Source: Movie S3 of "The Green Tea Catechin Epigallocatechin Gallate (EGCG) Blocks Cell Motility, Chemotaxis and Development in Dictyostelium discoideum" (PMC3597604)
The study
The authors plate starving Dictyostelium amoebae on agar with or without EGCG and examine development, cAMP signalling, cell movement and gene expression.

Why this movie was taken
It is the untreated control (label "No treatment") for a matching movie with 3 mM EGCG. Washed AX4 cells expressing the FRET sensor Epac1-camps, which reports cytosolic cAMP, were plated as a monolayer on 1% agar and imaged with a 10x objective. Single panel, heat map of FRET signal: the caption says yellow is high cAMP and purple is low. The paper does not explain the black areas; they are probably background without cells. One image every 30 s for 140 min; the printed clock (h:min:s) runs from 06:40:00 to 08:59:30, matching the stated imaging start 400 min after plating. Field of view 0.8 x 0.8 mm (about 3.1 µm per pixel). The caption cites Figure 7A for a snapshot, but the FRET data are in Figure 5.

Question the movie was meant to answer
How does the cAMP signal vary in space and time in untreated cells during this period of development, and how are the cells arranged meanwhile?

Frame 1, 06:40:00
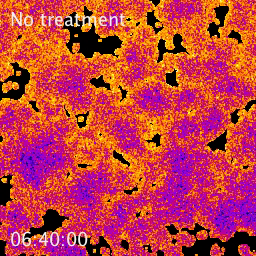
Starving Dictyostelium amoebae, deprived of food, coordinate by relaying cAMP. In the known circuit, extracellular cAMP binds the receptor cAR1 and activates the adenylyl cyclase ACA. The cell makes and secretes more cAMP, then adapts, while phosphodiesterase clears the signal so that it can respond again. Neighbours repeat this every several minutes, so waves cross the population and cells crawl up each passing gradient, eventually gathering into streams and mounds. Epac1-camps changes its FRET when it binds cAMP inside the cell, so the map reports each cell's own cAMP response, not the secreted signal. This control asks how that response is organised in space and time without EGCG.

At 400 min after plating, the amoebae still form a nearly continuous sheet, broken by cell-free gaps and a few isolated cells or small clumps, with no streams or mounds. Cytosolic cAMP is uneven: low-signal patches roughly 100 µm or more across, many cells wide, lie among higher-signal regions, so neighbours probably share a signalling phase. No clear wave front or spiral stands out, and one frame cannot show whether the patches travel. Cells bordering gaps often read high, but thin edges can bias FRET there.

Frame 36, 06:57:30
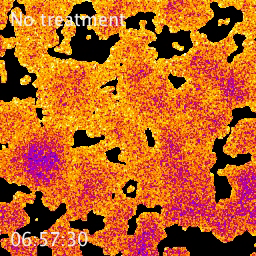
The amoebae raise and lower cytosolic cAMP almost together, as expected of relay followed by adaptation and cAMP clearance. Much of the sheet peaks near 06:42, 06:47:30 and 06:53 and is climbing again at 06:57:30, a cycle of about 5.4 minutes, close to the 5.6 minutes reported for early aggregation (PMC6345914). The rise in the first 30 s is nearly uniform, so the very low opening level is probably partly a recording offset. The cells are not exactly in step: the left patch peaks first, about half a minute before the centre and later a full minute, with intermediate leads around it and the upper right last. The response therefore spreads outward from the left, which is probably an early pacing site.

The low patch at the left stays in place throughout, so my earlier reading of the patches as shared signalling phase is incomplete. It swings as widely as the rest of the sheet around a lower level, so its cells do signal. They probably have a lower baseline, or are piled thickly enough to bias FRET.

Meanwhile the sheet is opening up. Small gaps on the right join into a branching channel and the upper gaps widen, while some central openings close again. Cells are therefore crawling and drawing together, probably early chemotactic gathering, but no streams or mounds have formed.

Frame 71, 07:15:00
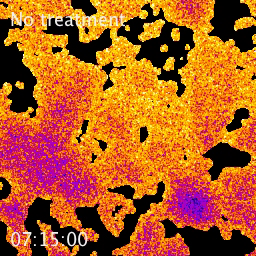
The amoebae of the left patch now pulse faster than the rest and slip out of step with them. The central sheet keeps its cycle of about 5.4 minutes, peaking near 06:58:30, 07:03:30, 07:09 and 07:14:30, while the left patch peaks near 07:01:30, 07:06:30, 07:11 and 07:15, under 5 minutes apart. It is therefore lowest when the centre is high, near 07:04 and 07:09, without being silent.

The offset is graded in space. Between 07:00 and 07:10 the left patch leads by over 2 minutes, cells about 0.15 mm away lead by about 1 minute, and those 0.3 mm away hardly lead at all. This fits a fast local pacemaker whose signal spreads outward but does not yet entrain the whole sheet. The lower-right patch also runs up to a minute ahead of the centre, so it is already falling at 07:15 while the centre is still high. These low areas keep recurring in the same places, perhaps where cells are accumulating.

The sheet continues to break up: upper gaps merge and strand small clumps, lower gaps join into a channel, and the right channel closes in places. Cells are probably gathering into broad territories, still without clear streams or mounds.

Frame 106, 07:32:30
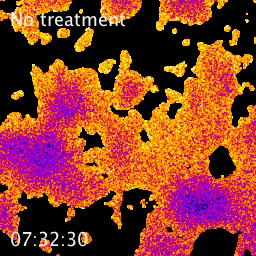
The amoebae are drawing together into separate, compact territories while still cycling cAMP. Above, the sheet detaches from the top clumps, and the upper-right lobe narrows and pulls back. A central clump rounds up while keeping a narrow link below, and the lower gaps join into wide clearings. Some strands at the borders resemble short streams, but no mound is evident.

Pacing shifts to the lower right. Cells there peak near 07:18, 07:22:30, 07:26:30 and 07:30:30, about every 4 minutes, whereas the left patch and upper-left lobe peak together near 07:19:30, 07:25 and 07:31, about every 5 to 6 minutes. The centre sits between the two rhythms and peaks unevenly, near 07:19:30, 07:24:30, 07:29 and 07:32. By the end of this interval its peak follows the lower right by about a minute and a half, so the faster centre is starting to drive its neighbours. In excitable tissue the quickest pacemaker usually wins, which probably explains the change.

Low-signal cores deepen at the established sites and appear in the upper-left lobe and rounded clumps, while margins stay high. This supports local cell accumulation, although tissue thickness may lower the FRET reading there.

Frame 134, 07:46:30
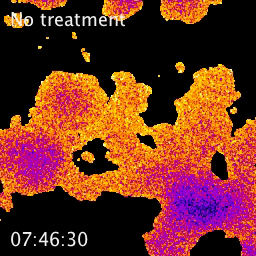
The amoebae now pass cAMP waves from the lower-right territory to the left one. Cells at the lower right peak near 07:34, 07:39:30 and 07:44:30. After the middle of these peaks the rise moves through the centre by 07:41 and reaches the left territory and upper-left lobe by 07:42–07:42:30, covering the left half of the sheet at roughly 0.2 mm/min. The apparent opposition of the two sides is thus mainly this travel time of two and a half to three minutes, about half of a cycle lasting about 5 minutes. The left territory now takes one beat for each beat of the right, so the lower right has probably become the pacemaker. Cells climbing an oncoming wave would be drawn toward it, although individual cells cannot be followed here.

Cells meanwhile consolidate. Central gaps merge into one clearing and leave a small clump stranded by 07:46:30. Ragged strands along the lower border vanish as that edge smooths, and several small clumps above disappear, probably drawn into the lobes. The central clump I described as separating has instead rejoined the sheet broadly. The territories are becoming compact and smooth-edged, probably through chemotaxis and cell–cell adhesion, but they remain linked and show no distinct mound.

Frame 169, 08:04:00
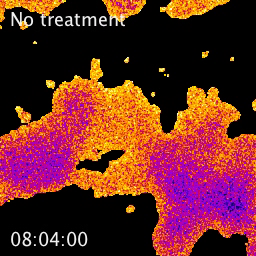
The amoebae keep sending cAMP waves from right to left, now more often and more slowly. The lower-right territory peaks near 07:50, 07:55 and 08:00, the upper-left lobe about two minutes later, and the left core near 07:53, 07:58 and 08:03. The steady alternation of the two cores is therefore a travel delay of about three minutes. Waves cross the left part of the band at roughly 0.12 mm/min, and the cycle there shortens from about 5 toward 4.3 minutes. In other work, waves also become more frequent and slower as aggregation proceeds, because cells have less time to recover between them (PMC10027319). By 08:04 the shorter cycle brings the two sides close to the same phase, which explains why both low regions look shallower.

Cells meanwhile pull inward. The upper-right lobe retracts about 65 µm, leaving small clumps at its tip. The two upper-left lobes merge, the stranded clump rejoins the sheet as the central clearing narrows to a slit, and the right-hand gap closes. Chemotaxis and adhesion probably drive this, but the mass remains joined, without a distinct mound.

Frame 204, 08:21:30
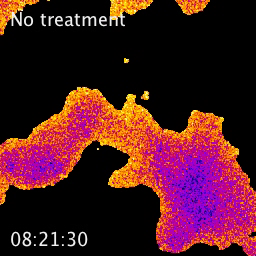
The amoebae of the right territory now organise cAMP into rotating waves. High and low zones turn about two points roughly 150 µm apart, both counterclockwise, and the cycle shortens from about 4 to 3.5 minutes. The core's deepest part shifts with this rotation, so its movement is signalling as well as any cell accumulation. Rotating cAMP waves are known in loose mounds (PMC6345914), and each turn sends out a wave. Here waves leave along the bridge at roughly 0.1 mm/min and slow to about 0.05 mm/min over the upper lobe. Cytosolic cAMP in the lobe is low near 08:11:30, 08:15 and 08:18:30. A second set of waves moves inward from the outer end of the left territory and meets the first near the left core; its source cannot be placed.

Cells meanwhile turn the sheet into one arched band. The central slit, which I described as narrowing, widens instead, and the strand below it thins and parts between 08:09 and 08:11, briefly rejoining once. Its right-hand remnant shortens toward the right territory. The upper-right lobe retracts about 75 µm, and the right margin also pulls in. Opposing chemotaxis toward two centres, with cell–cell adhesion, probably stretched the strand until it broke. The right territory keeps a low-signal core, where deepening tissue may also bias FRET.

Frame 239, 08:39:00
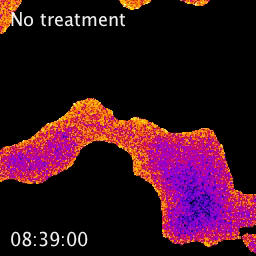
The amoebae consolidate into a compact right aggregate that keeps rotating cAMP waves, while a smooth, arched band still ties it to the left territory. The two rotation points persist and draw together from about 150 to 100 µm as the aggregate contracts. The cycle shortens to about 3 minutes, and waves cross the bridge and band from right to left at 50–60 µm/min. The upper lobe therefore keeps pulsing, with cAMP high near 08:26, 08:29:30, 08:32:30, 08:35:30 and 08:38:30. The left core follows at first, then goes about six minutes without a clear peak after 08:32:30. Waves still enter the left territory from its outer end, so interference between the two sets may explain the irregular beat. The persistent right core carries these pulses on a low level, which suggests lasting low cAMP or thickening tissue that biases FRET; this view cannot separate them.

The broken strand's remnant shortens about 80 µm and is nearly absorbed. The upper-right lobe retracts about 60 µm, the right margin draws in, and the bridge's narrowest part thins by roughly a third. Outlying clumps disappear, probably by joining larger groups. Chemotaxis probably pulls protruding cells inward while adhesion keeps the band continuous and smooths its edges.

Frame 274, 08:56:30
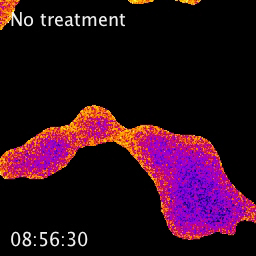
The amoebae are resolving the arched band into three linked groups while cAMP waves keep running through them. The upper lobe rounds up between two constrictions: its junction with the right aggregate thins from roughly 75 to 55 µm and its junction with the left group from about 115 to 80 µm, without breaking. Cells probably withdraw from the necks toward local centres, with adhesion rounding each group. The broken strand's last stub is absorbed by about 08:48, the right aggregate's upper corner smooths, and the arm leaving the field narrows.

Waves about 2.8 minutes apart pass right to left at 55–65 µm/min, crossing the narrowing neck. The lobe's low-signal core is therefore periodic: it appears near 08:40, 08:43:30, 08:46:30, 08:48:30, 08:51 and 08:54, and fades between. A cycle this short resembles the 2.5 minutes reported for loose mounds (PMC6345914). Inside the right aggregate, two rotation points are clear until about 08:44 but only one by about 08:49, and near 08:52–08:54 high cAMP spreads outward from the core as a ring. The left group beats less regularly, but from about 08:47 waves run through it toward its outer end. The right core stays low beneath these pulses, so a lasting baseline or thickness effect probably adds to them.

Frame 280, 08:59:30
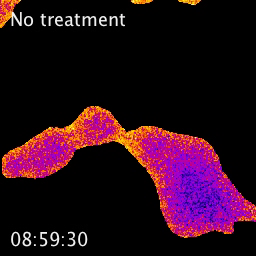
The amoebae still relay cAMP along the linked groups as the movie ends. The upper lobe's low-signal core fades by 08:57:30, is gone by 08:58 and returns by 08:59–08:59:30, one more cycle of about 3 minutes. The right aggregate's shoulder beside the bridge rises and falls in step with it. The two sites lie about 170 µm apart, and waves 3 minutes apart moving near 60 µm/min are spaced by about that distance, so they are probably one wavelength apart.

In the left group, low cAMP moves outward, away from the lobe: it reaches the inner part near 08:56:30, the core at 08:58 and the outer part by 08:59, roughly 145 µm in two and a half minutes. This matches the wave speed in the band and supports waves entering from the lobe. The right core stays low while shifting and changing depth, so a lasting baseline or thickness effect probably adds to its pulses.

Cells meanwhile pull the left group's outer end in slightly and thin the lobe–right junction from about 55 to 40 µm, but it holds: three linked groups remain.

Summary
Starving Dictyostelium amoebae are known to relay cAMP: secreted cAMP binds cAR1, ACA makes more, cells adapt, and phosphodiesterase clears the signal. Cells crawl up the resulting gradients and adhere. At 06:40 the amoebae formed a nearly continuous sheet, which pulsed almost together about every 5.4 minutes. A left patch led, then pulsed faster and slipped out of step by about 07:05. From about 07:18 the lower right pulsed fastest and by 07:40 sent waves across to the left. As cells drew into territories, waves came more often and travelled more slowly: roughly 0.2 mm/min near 07:40, 0.12 by 08:00 and 0.05–0.06 after 08:20, with the period falling to about 2.8 minutes. From about 08:04 the right territory held two rotating centres, reduced to one by about 08:49. Lobes retracted, a strand parted between 08:09 and 08:11, and its remnant was absorbed by about 08:48. By 08:59:30 the area covered by cells had fallen about fourfold, leaving a right aggregate, an upper lobe and a left group joined by necks. Chemotaxis and adhesion probably drove the gathering, although individual cells were not followed.

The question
The movie answers this well. Cytosolic cAMP varies in time as regular pulses whose period shortens from about 5.4 to 2.8 minutes. It varies in space first as a nearly synchronous sheet with local leaders, then as waves moving from the right territory to the left, and later as rotating waves in the right aggregate that feed waves along the band. The cells' arrangement changes with it: a gapped sheet at 06:40, broad territories at 07:15, one arched band after 08:11, and linked compact groups by 08:59:30. What stays unsettled is the baseline. The signal falls from margin to interior at every stage, and low cores still pulse, so thickness may bias FRET and low cores are not proof of low cAMP. Low interiors also appear in the matching EGCG movie. The source of the waves entering the left territory's outer end lies at or beyond the field edge.

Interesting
1. The cells of the two early low-signal patches became the pacemakers, first left, then lower right, and the right aggregate formed around the second. Modelling predicts that denser places become signalling centres (PMC6408547), so accumulation could explain both the low reading and the lead. The leads are clear; their cause is not. A cAMP-insensitive Epac mutant sensor with confocal height maps would separate density from signalling.

2. The waves became more frequent and slower together, and rotation appeared as the pulses quickened. Other work links faster circulation of the wave at the centre to higher frequency, lower speed and the onset of collective movement (PMC10027319). Here two centres turned in the same sense for about 40 minutes, which is well supported, but whether rotation caused the quickening is not shown. Breaking one rotor with local light-driven cAMP production would test it.

3. The amoebae divide a continuous band at necks, yet waves keep crossing them, so the groups still share a signal as they separate. One strand breaks completely. Competing centres may pull cells apart; in other work, secreted counting factor triggers stream breakup (PMC6592521). The splitting is certain, its cause is not. Tracking cells through necks, cutting necks by laser, and imaging countin mutants would test this.

